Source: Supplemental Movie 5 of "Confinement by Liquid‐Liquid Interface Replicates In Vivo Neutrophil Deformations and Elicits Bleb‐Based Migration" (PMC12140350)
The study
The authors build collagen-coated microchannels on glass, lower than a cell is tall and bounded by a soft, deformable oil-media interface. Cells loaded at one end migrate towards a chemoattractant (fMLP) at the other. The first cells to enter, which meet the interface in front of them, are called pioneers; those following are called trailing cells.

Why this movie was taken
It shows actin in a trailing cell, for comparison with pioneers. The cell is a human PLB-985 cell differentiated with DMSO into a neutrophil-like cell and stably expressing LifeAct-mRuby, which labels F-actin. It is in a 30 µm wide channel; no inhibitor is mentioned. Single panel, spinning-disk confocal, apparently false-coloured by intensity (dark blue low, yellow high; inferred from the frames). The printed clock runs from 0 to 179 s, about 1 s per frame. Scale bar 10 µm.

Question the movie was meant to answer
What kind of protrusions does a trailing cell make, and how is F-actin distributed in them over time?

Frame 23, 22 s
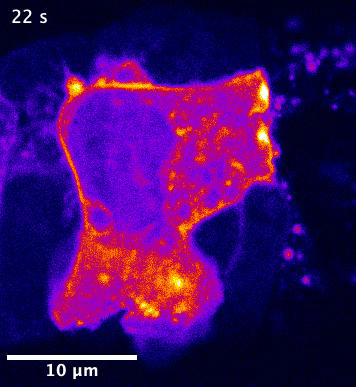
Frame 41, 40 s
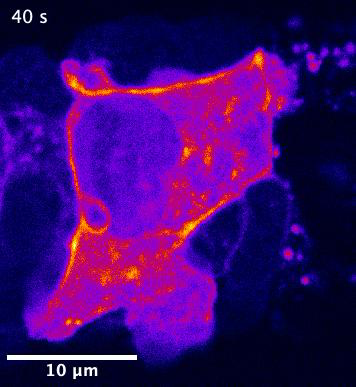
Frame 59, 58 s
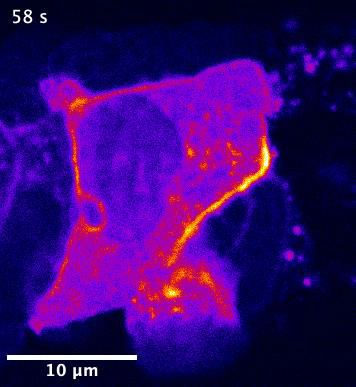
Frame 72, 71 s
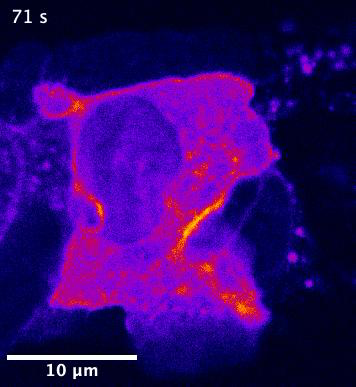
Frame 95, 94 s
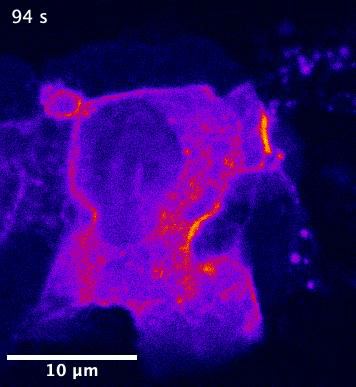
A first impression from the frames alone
Recurring sequence: a local F-actin flash at an edge is followed by a dim protrusion from the same place. Seen: the cell repeats one sequence at several unrelated sites. An actin band in the lobe (5-15 s) precedes the margin that pushes past it by 22 s. Tip foci in the arm (20-26 s) become a line with a flap beyond it (28-40 s). The arm's distal cable (56-61 s) dims before a bulge appears nearby (69-71 s). The line at the arm's end (92-97 s) is accompanied by a smooth margin outside it, which began at about 88 s. Lobe corner foci (126-132 s) precede the ragged margin (138 s). The rear wedge (143-153 s) precedes the dome (158-168 s). Inference: brief local actomyosin compaction may raise local pressure or tear cortex from membrane, and so choose where the next protrusion starts, even for protrusions that later look like polymerising sheets. That would blur the sheet/bleb split in a trailing cell. Caveats: the sites were picked by eye, and at the arm's end (88-94 s) the margin starts with or slightly before the bright line.

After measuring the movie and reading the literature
Actin flashes rarely precede the next protrusion
In this one confined neutrophil-like cell the brief bright actin flashes are real, but only one of seven picked examples clearly comes before a push from the same place, and across all detected flashes a large push follows about as often as at ordinary stretches of the edge, except under the strictest outline.

The first reader proposed that this confined neutrophil-like cell repeats one sequence: an actin flash at an edge, then a dim protrusion from the same place. Two things come first. The proposed cause, compaction raising pressure or tearing cortex from membrane, cannot be tested here: there is no myosin or membrane marker and no inhibitor. And the sequence itself fails the main counts, with one contrary result.

The flashes exist after colour inversion and bleaching correction. Of seven named sites, only one clearly leads. The upper arm-tip focus peaks at 23 s and the edge starts outward at 26-27 s, leaving the line behind as a dim flap grows. A similar focus 3 um below, peaking at 20 s, is followed by almost nothing. The lobe was advancing before its band formed. The cable end produced no real protrusion. At the arm end the dim margin starts at about 85 s and the line at 91 s. Lobe corner and rear dome move together with their flashes.

The first reader's own refutation test was run. With the outline that includes dim margins, 5/30 flashes were followed by more than 1 um of advance, against 0.18-0.19 at random edge points. Looking backwards, a strong flash preceded 0/21, 1/23 and 3/28 protrusion onsets under three outlines, against 0.16-0.17 at random points. The outcome measure itself works (0.97-1.00 at known starts), but the detector misses one named site, the arm-end line.

Against this, the strictest outline gives larger gains after flashes: 0.67 against 0.47 um (p=0.042), and 6/28 against 0.07 for gains above 1.5 um (p=0.006), uncorrected. That outline sees bright material only, so it may partly score actin refilling a margin already there; that is inference. With about thirty flashes from one cell, a modest effect in a minority of events remains possible.

In the pioneer movie 2/8 flashes equals chance, though two foci precede blebs by eye. Movie 7 shows blebs from a long-lived rim.

What is seen is a bright line persisting inside a dim margin. It may be old cortex at the base of a bleb, or the wall of a thick body with a thin sheet beyond; one focal plane cannot decide. The source prints this cell in Fig 6E as pseudopodia, counts rare trailing blebs, and its S11E caption describes membrane beyond actin (panel not viewable). The nearest opened paper links myosin build-up to bleb sites in Dictyostelium. Nothing new is established.

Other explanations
1. Local actomyosin compaction selects the site (first reader). For: arm tip; strict-mask excess; published myosin build-up before blebs. Against: counts above, wrong order at lobe and arm end. No myosin, membrane marker or inhibitor here, so untested. About 12% as a general rule.
2. Bleb with the old cortex left as a line (actin scar), the line being a remnant. For: arm tip, arm end and rear dome keep a line at the base, like pioneer blebs. Against: peak speeds about 0.1-0.3 um/s, while Fig 6E pioneer blebs appear within 1-2 s; no membrane label. About 40% for those three sites; compatible with the main explanation.
3. Thin sheet sliding past a thick body, dim because little of it lies in the optical slice. For: dim uniform margins overlapping neighbours. Against: rounded dome at the rear. About 40% for arm end and lobe. Untested: single plane.
4. Bleaching, display scaling or repeated frames producing the flashes: excluded.

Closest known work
Nearest: PMC9037949 (opened), Dictyostelium blebs; myosin accumulates in the cortex before and at nucleation (39 blebs, 19 cells) and cortex gaps precede detachment. Same: local cortical change before a dim protrusion. Differs: myosin, bleb-centred, other organism. Left as new here: nothing established, only one clean lead in a trailing cell.
PMC6805013 (opened): confined neutrophils, bleb-based protrusion, Rac against edge velocity around the perimeter; differs: Rac, WAVE-null.
PMC7725310 (opened): pseudopod starts are random events, neutrophils included.
PMC4766498 (opened): F-actin through protrusion and retraction in fibroblasts, minutes scale.
PMC5532237 (abstract only): geometry predicts bleb sites.
PMC12140350 (opened): source.

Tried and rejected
Edge-wide cross-correlation: positive side weak and threshold dependent; actin is also high where the edge recently retracted or stood still. First onset list: included clusters on the left where neighbours join the mask and missed the slow arm-tip onset; replaced by a check. Same-site null (three masks) and past-matched null (mask 26): past-matched gave 0.65 um, more than the flashes' 0.51. Strict-mask excess kept as contrary evidence but not accepted as proof: several cut-offs tested, one cell, absent at the mask that includes dim margins. Automatic dome flash time (173 s) is a later spot and was not used. Not possible here: membrane or myosin marker, inhibitors, second trailing cell.

